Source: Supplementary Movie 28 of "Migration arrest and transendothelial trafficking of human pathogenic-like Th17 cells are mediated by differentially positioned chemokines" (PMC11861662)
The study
The authors sort CD4+ T cells from the blood of healthy human donors into subgroups by the chemokine receptors CCR6 and CCR2, perfuse them over cytokine-activated human endothelial monolayers in flow chambers, and test what individual chemokine receptors do in the T cells' interaction with the endothelium.

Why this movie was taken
Most flow experiments used umbilical vein endothelial cells; this one belongs to the set using human dermal microvascular endothelial cells (HDMECs). The perfused T cells are the CCR6(high) CCR2-negative subgroup. The caption names no inhibitor; the exact cytokine treatment of this monolayer is not stated. Single panel, greyscale DIC, 20x objective, no fluorescent marker. Per the methods, shear stress is 0.75 dyne/cm2 for 4 min, then 3 dyne/cm2 for 16 min, at 37 °C. Images were acquired at four per second, but this file has 99 frames, about 10 s apart by the printed clock, from 3:00.9 to 20:00.3 (min:s). Scale bar 50 µm.

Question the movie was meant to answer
How do T cells of this subgroup behave on the dermal endothelial layer under flow, and does that behaviour change over time?

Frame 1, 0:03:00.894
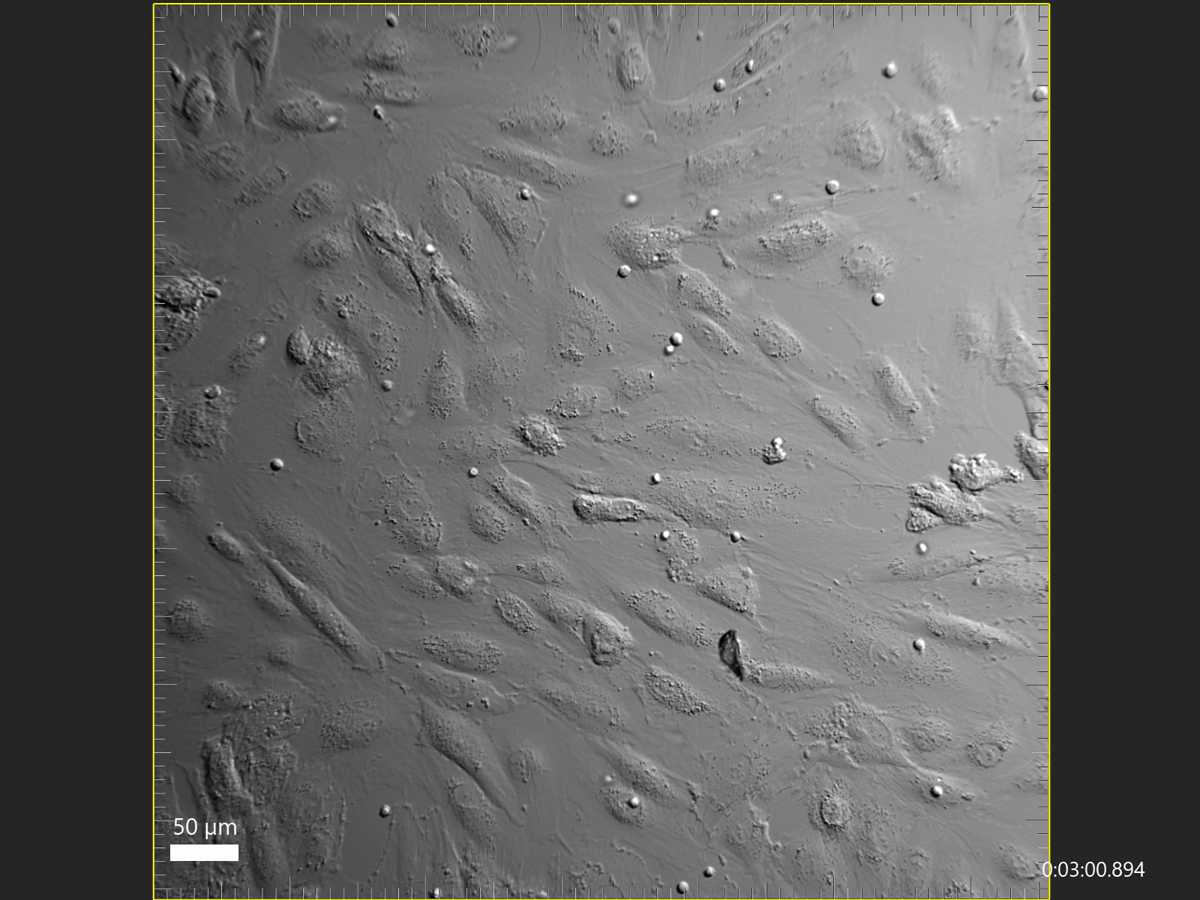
The T cells are being captured from flow onto inflamed skin endothelium, the first step in leaving the blood. About thirty small, refractile cells, roughly 8-10 µm across, lie scattered over a layer of broad, flat HDMECs with granular regions around their nuclei. A few endothelial cells are thick or rounded up, so the layer is uneven.

In such systems, cytokines make endothelium display selectins, ICAM-1, VCAM-1 and chemokines. Selectins and VCAM-1 slow passing T cells. Surface-bound chemokines then signal through T-cell receptors to activate the integrins LFA-1 and VLA-4, and the cell arrests, flattens, polarizes, crawls and may cross the layer. CCR6 responds to CCL20, which can trigger arrest. These cells lack CCR2, the CCL2 receptor, which earlier work on human CCR6+ T cells linked to the crossing step. The movie therefore asks how far they get without it.

If the clock starts with perfusion, shear is still at the low accumulation level, with the fourfold rise about a minute away. Most T cells are still round, with little sign of spreading or a leading edge, as expected soon after capture. One frame cannot separate rolling from firm arrest, and a few blurred cells may still be above the layer.

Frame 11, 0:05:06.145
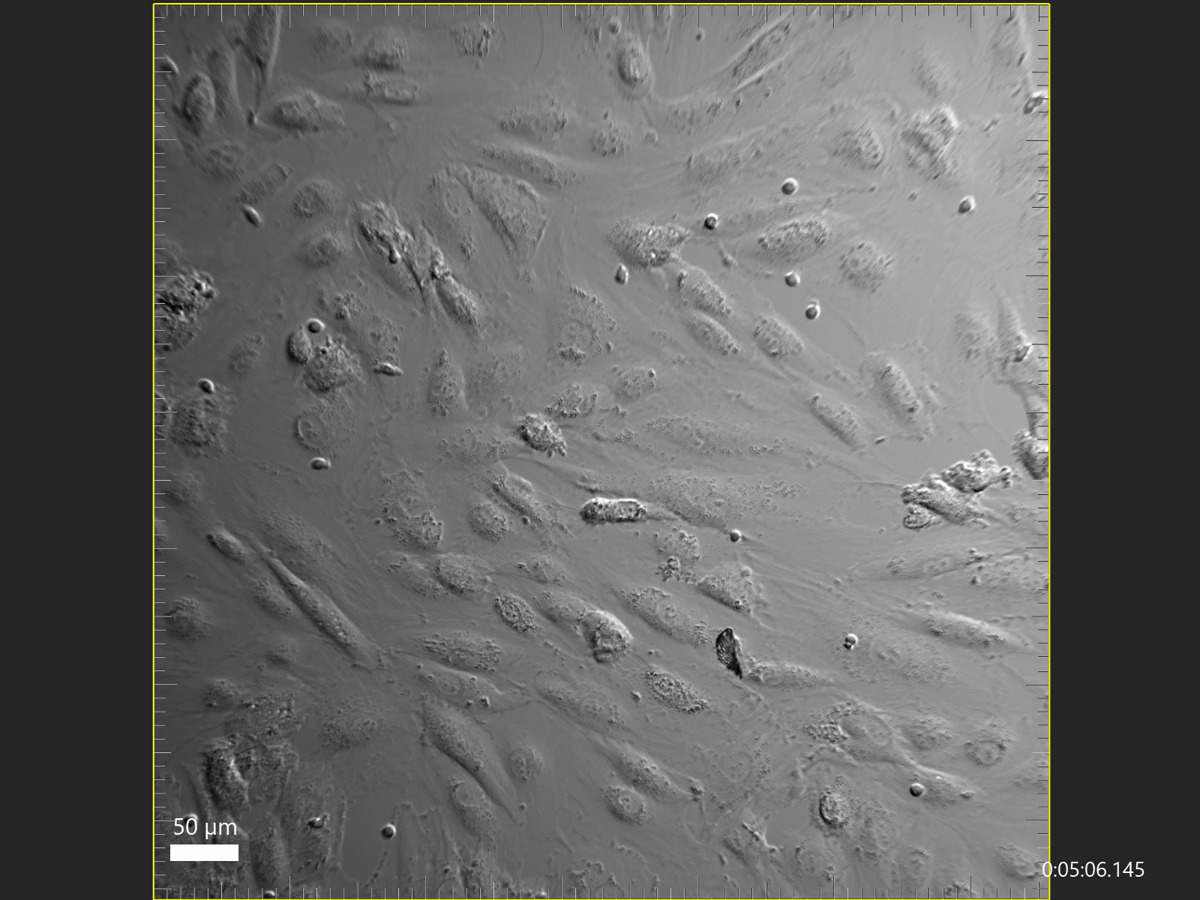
The T cells have gone through selection by flow: weakly held cells are gone, and most of those left are firmly arrested. Until about 4:03 the population was building up and turning over, with round cells appearing, leaving or shifting tens of micrometres between images, as in rolling or brief tethering, and it reached about forty. By 4:16 only about half of those remained. That timing fits the programmed rise to 3 dyne/cm2, and cells blurred into streaks at 4:16 and 4:28 fit the faster flow.

Several survivors had already stopped beforehand, including a few near the granular nuclear regions that held almost the same position from about 3:25 to 5:06. Chemokine-activated integrins probably anchor them, since selectin bonds alone rarely hold a cell still, though no receptor is blocked here to test this. Not all survivors are arrested: one round cell travels on at a few micrometres per second from 4:16 and is gone by 5:06, and another creeps the same way, as in rolling on reversible bonds. Some survivors are now oval or flattened, an early sign of spreading and polarization, while others remain round. Net crawling is still slight, and no crossing is evident.

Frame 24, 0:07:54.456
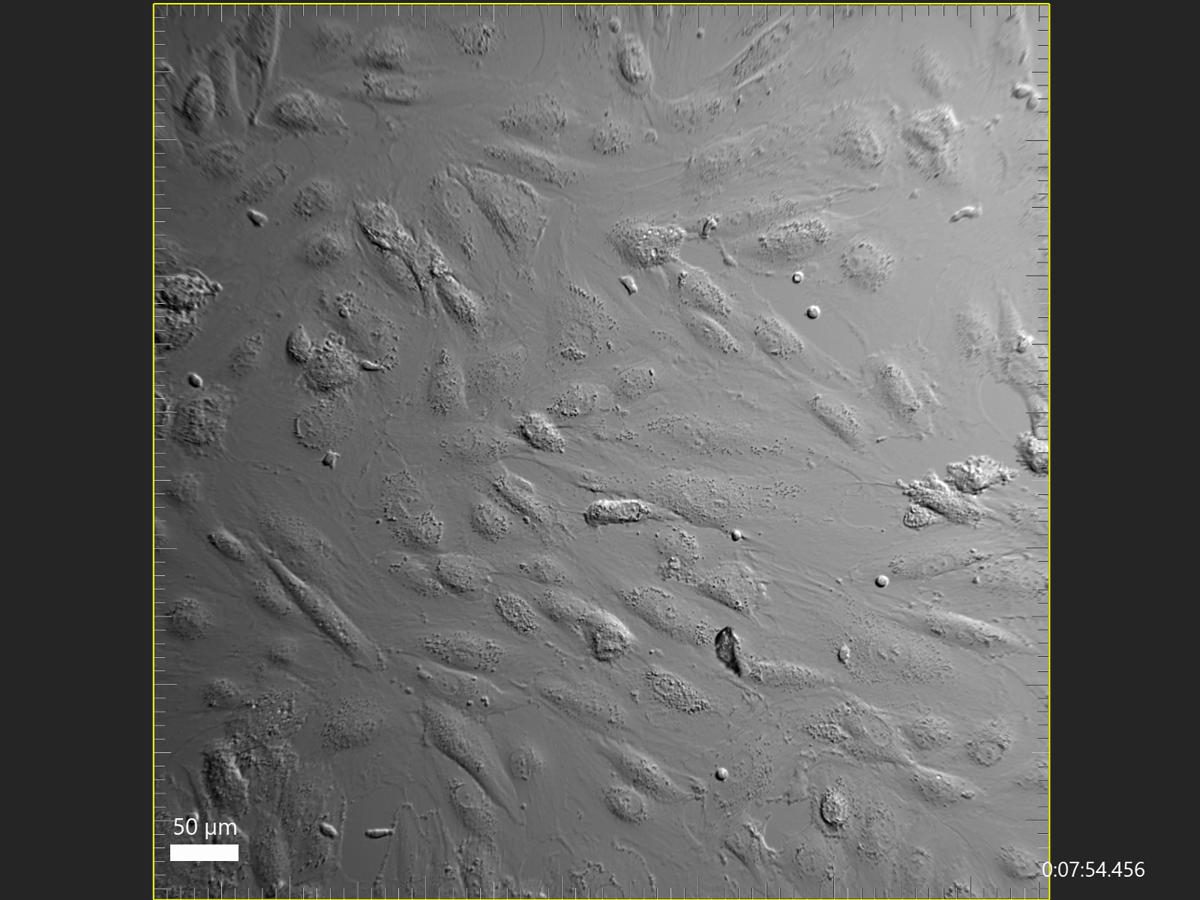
The arrested T cells are switching from holding on to polarizing, and one begins to push a flat protrusion that is probably the first step of crossing. From about 5:56 several lose their round outline. One over the thin endothelium becomes a curved body more than 20 µm long, and others turn angular or rod-shaped. Probably chemokine signals, with traction through bound integrins, drive actin protrusion at one end and myosin contraction at the other. Net displacement is mostly about a cell diameter or less, so they are mainly spreading and probing nearby.

In a close pair beside a bare patch, the cell at the margin of an endothelial cell sends out a smooth, low-contrast lobe from about 6:09. While the lobe lengthens toward that cell's nuclear region, the thick body shrinks by about a third in area; its neighbour hardly changes. A T cell feeding itself beneath endothelium looks like this in DIC, where only the part still on top casts a strong shadow (PMC5810271), but a thin lamellipod lying on top is not excluded.

Other cells never hold. One held until about 6:22, then travelled roughly 140 µm by 7:54, and another had begun drifting the same way earlier. They stay round and move at a few micrometres per second, which fits rolling on reversible bonds better than crawling.

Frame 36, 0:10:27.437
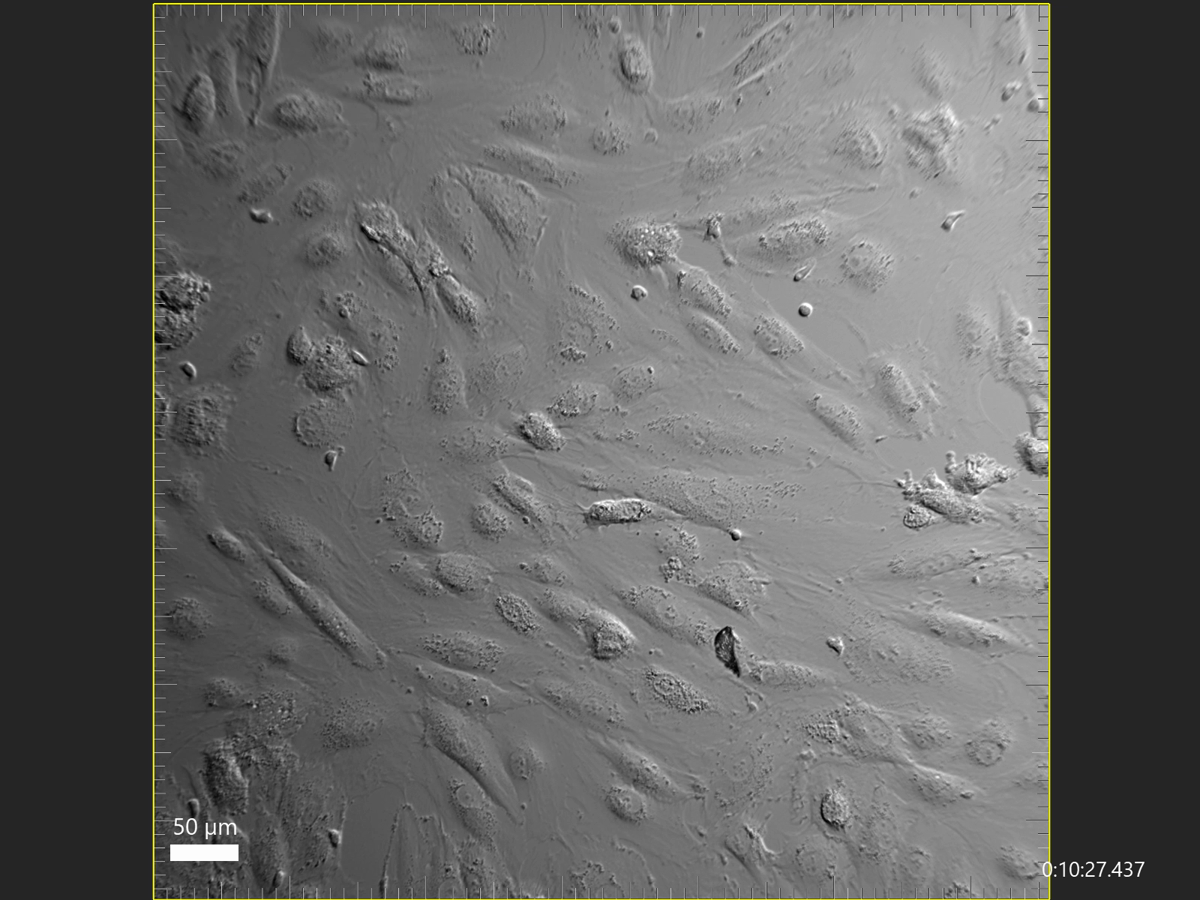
The T cells have split into cells that grip and change shape and cells that never hold on. One round cell, which rolled into view about half a minute before the last note and is not the earlier roller, travels almost half a millimetre over about two minutes, then leaves the field after 10:02. The earlier roller was last seen at 8:07. The uneven pace, roughly 1-6 µm/s, is far too fast for T-cell crawling and fits bonds forming and breaking under shear. Integrin activation probably never became strong enough to stop it.

In the close pair, one cell probably keeps feeding itself beneath the endothelial margin. Its flat lobe now reaches about 15 µm from the shrinking, tapered thick end, with bright ridges joining the two. Its neighbour does the opposite: it rounds up and slides about 6 µm downstream between 9:25 and 10:27, as if its contacts are failing. Cells only about 30 µm apart therefore take different paths.

The other adherent cells keep remodelling but mostly move about a cell diameter or less. A curved cell shortens and an angular one rounds up, showing that polarization is reversible. A rod-shaped cell disappears between 9:12 and 9:25. Such an abrupt loss favours detachment over crossing, which usually leaves a flattened, low-contrast body beneath the endothelium.

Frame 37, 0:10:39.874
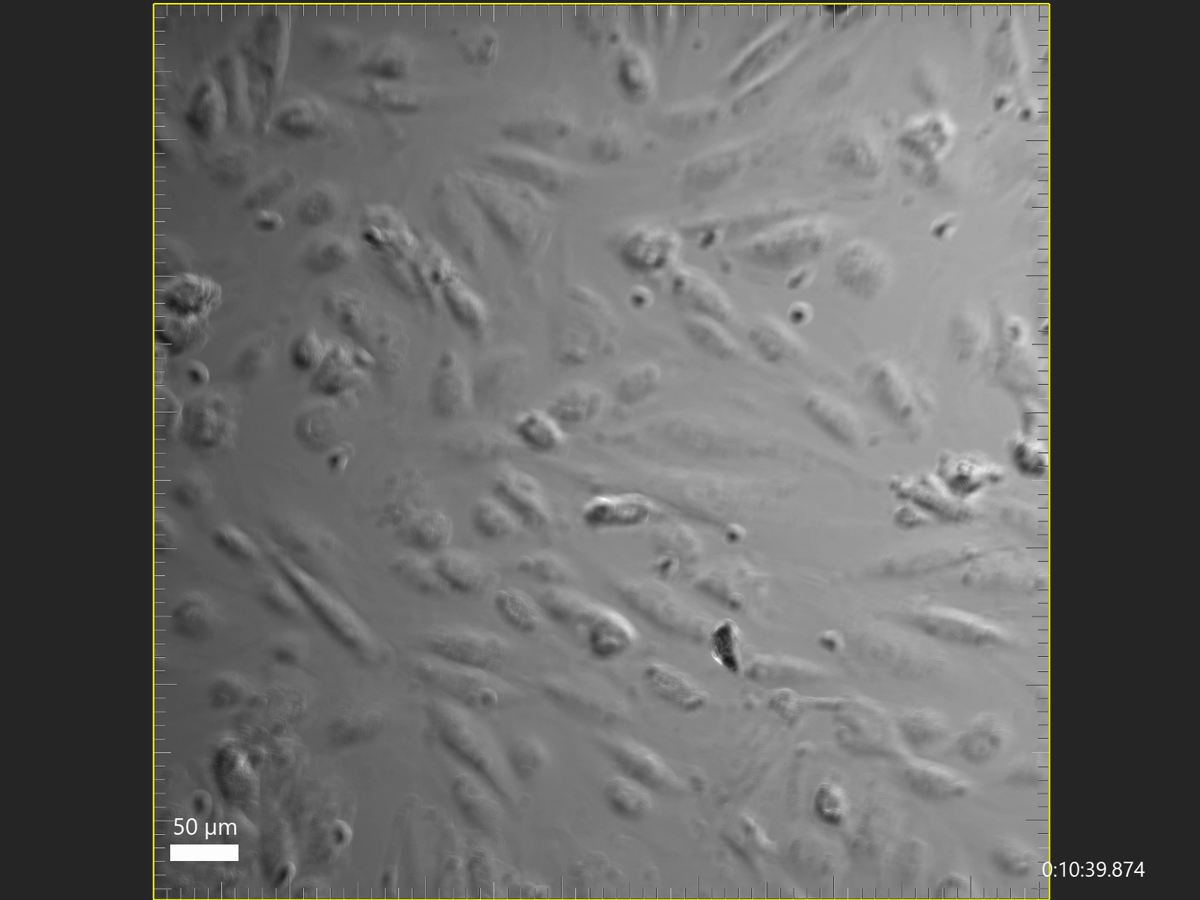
The adherent T cells are holding their places against the flow, with no detectable step forward in these 12 seconds. The tapered cell and its round neighbour are both still there, as are the attached cells over the thin endothelium and beside the granular nuclear regions. Their bonds therefore withstand the drag over this interval, probably through integrins, as before. T cells typically crawl at around 10 µm per minute, so even a crawling cell might advance only about 2 µm in this time, too little to judge here.

The whole layer has gone out of focus, and T cells and endothelium alike shift slightly toward the field centre, so neither the rounder T-cell outlines nor the lost endothelial granules and edges can be read as depolarization, crossing or a monolayer response. Fine protrusions and flattened cells beneath the endothelium cannot be assessed until focus returns.

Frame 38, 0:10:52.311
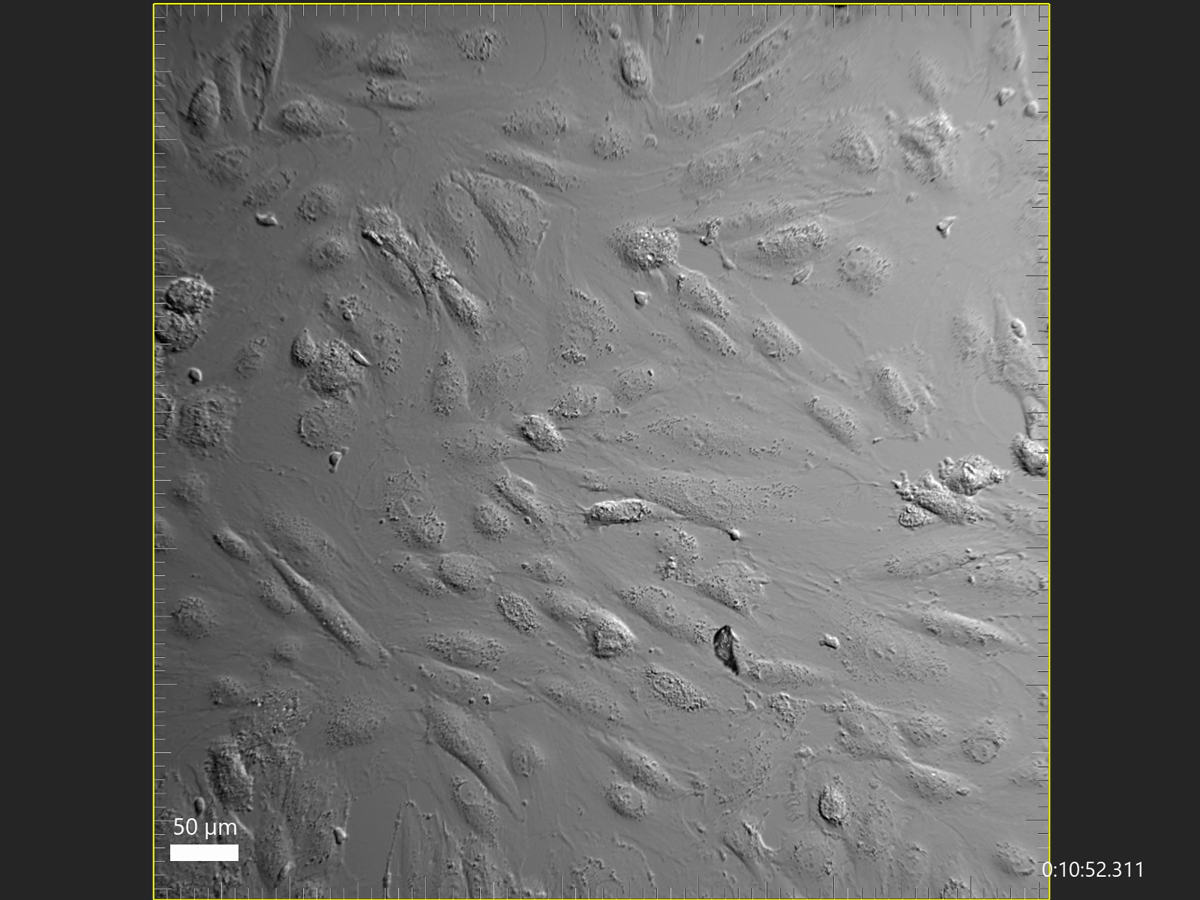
One T cell is probably slipping beneath the endothelium while its neighbour has lost its hold. With focus restored, the tapered cell of the close pair has lost most of its thick, bright relief. A smooth, flat body now lies under the endothelial margin where its lobe had grown, with a small dark tip left at the old position. Refocusing changes contrast everywhere, but the shrinking body and growing lobe before it make crossing the best explanation.

Its round neighbour is gone and leaves no flattened body. It had pulled in its small protrusions, rounded up and begun sliding with the flow before it vanished, so detachment is much more likely. Its integrin contacts were probably few and poorly anchored to actin.

The other T cells are still polarized, several with angular or tapered bodies and one with a short, knob-ended extension, so their rounder outlines 12 seconds ago were optical. Another, beside a granular nuclear region, touches a thin, knob-ended process. That process was there by 5:06, separate from the T cell, so it probably belongs to the endothelium rather than being a uropod or a tether. The endothelial granules and edges are back in place, and no new gap opens.

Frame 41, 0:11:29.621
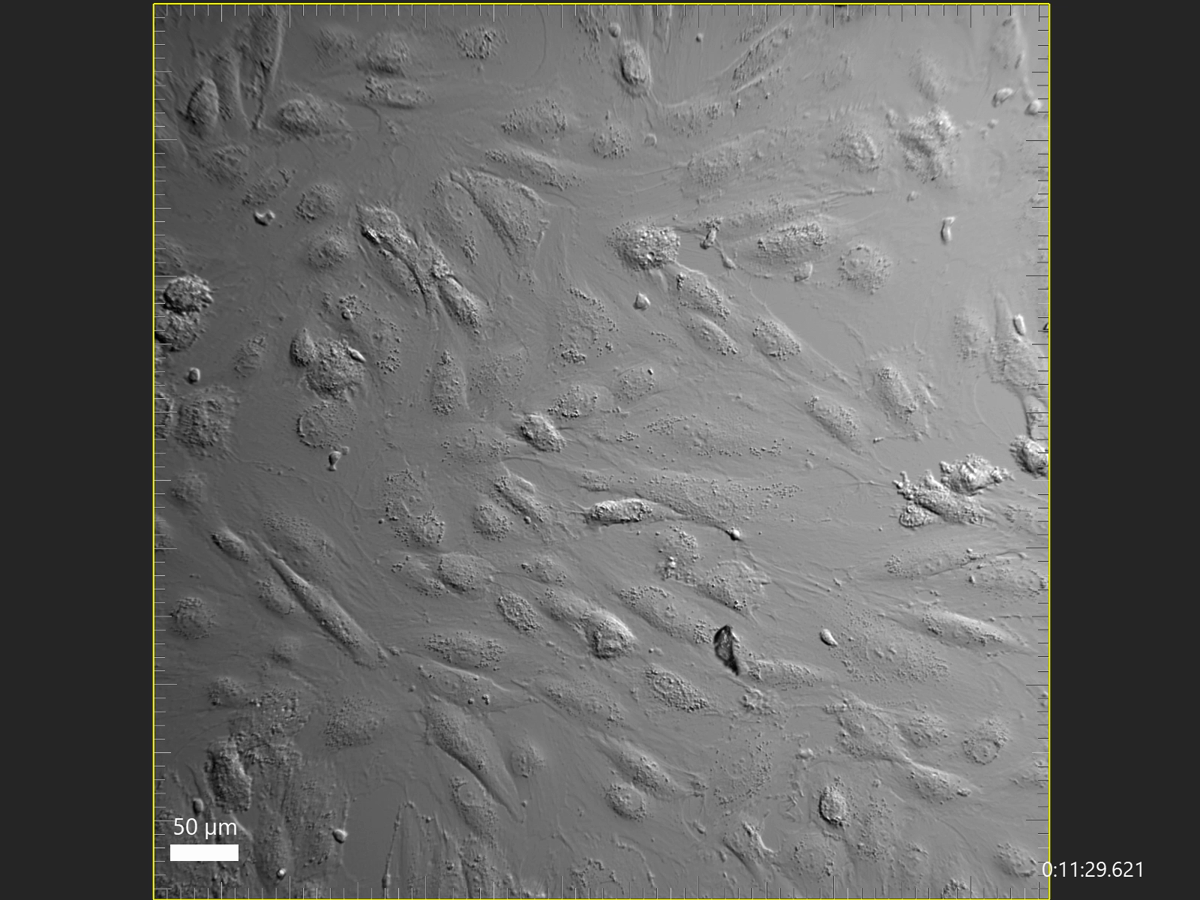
One T cell has all but completed its crossing, while the others remodel in place. The tapered cell of the former pair, the spindle beside the granular nuclear region, becomes broad, smooth and low in contrast by about 11:17, with only a dark corner still standing out. T cells beneath endothelium are flattened and lack strong edge shadows in DIC (PMC5810271), so it now probably lies almost wholly under the endothelial cell. From first lobe to this stage took about five minutes. Probably an actin-driven front opened the way at the cell's margin and myosin contraction squeezed the body through, but neither is labelled.

Over the thin endothelium, one angular cell becomes a narrow rod and another a smooth oval, with most of the change between 11:04 and 11:17. Another, near the edge of the layer, elongates from a rounder shape. Such rapid changes fit actin turnover and myosin-driven contraction, probably as competing protrusions give way to one front-rear axis, though a smooth oval could also be a cell partly losing its polarity. Their centres shift only a few micrometres in 37 seconds, so shape change still outpaces travel. The endothelium shows no new gap; the crossing leaves no lasting hole.

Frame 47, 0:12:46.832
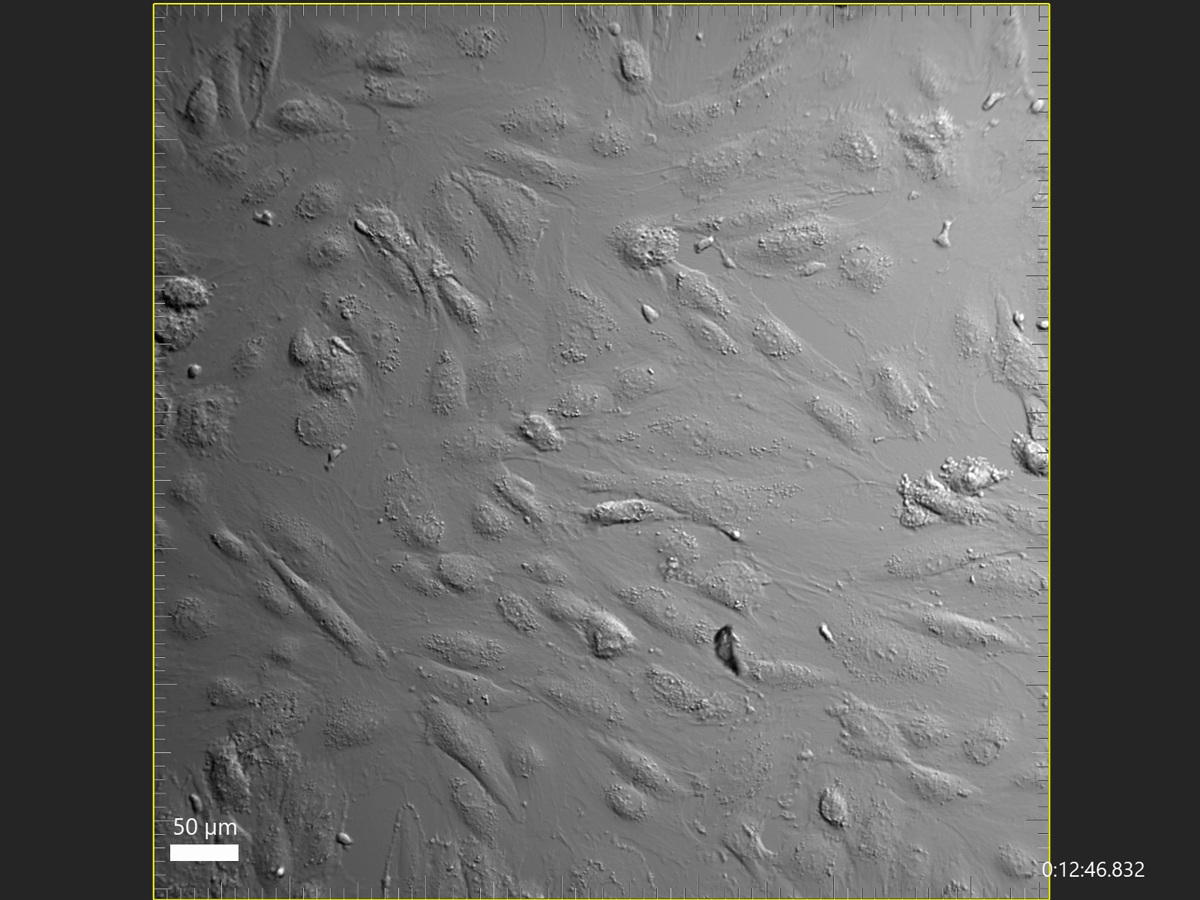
The adherent T cells are beginning to combine shape change with short steps, and the cell that crossed starts to move beneath the endothelium. The flattened, spindle-shaped cell loses its last dark corner by about 12:07 and narrows into a smooth, low-contrast body that heads between two granular nuclear regions, opposite to the direction in which rollers are carried. This fits active crawling in the narrow subendothelial space and rules out drag by flow.

Over the thin endothelium, one compact cell becomes oval and moves about 10 µm in 77 seconds. The cell lying on a granular nuclear region also shifts by roughly that much, but in another direction. That pace fits T-cell crawling, and the differing directions argue against simple dragging. Probably actin pushes one end forward while myosin contraction and integrin release free the other.

Other cells remodel nearly on the spot: the narrow rod becomes waisted with a forked end, the smooth oval narrows again, and another cell stretches out. The oval phase was therefore not a lasting loss of polarity. A small bright elongated body emerges from beside a thick endothelial cell by about 12:07, probably a T cell crawling along its ridge. No new endothelial gap is evident.

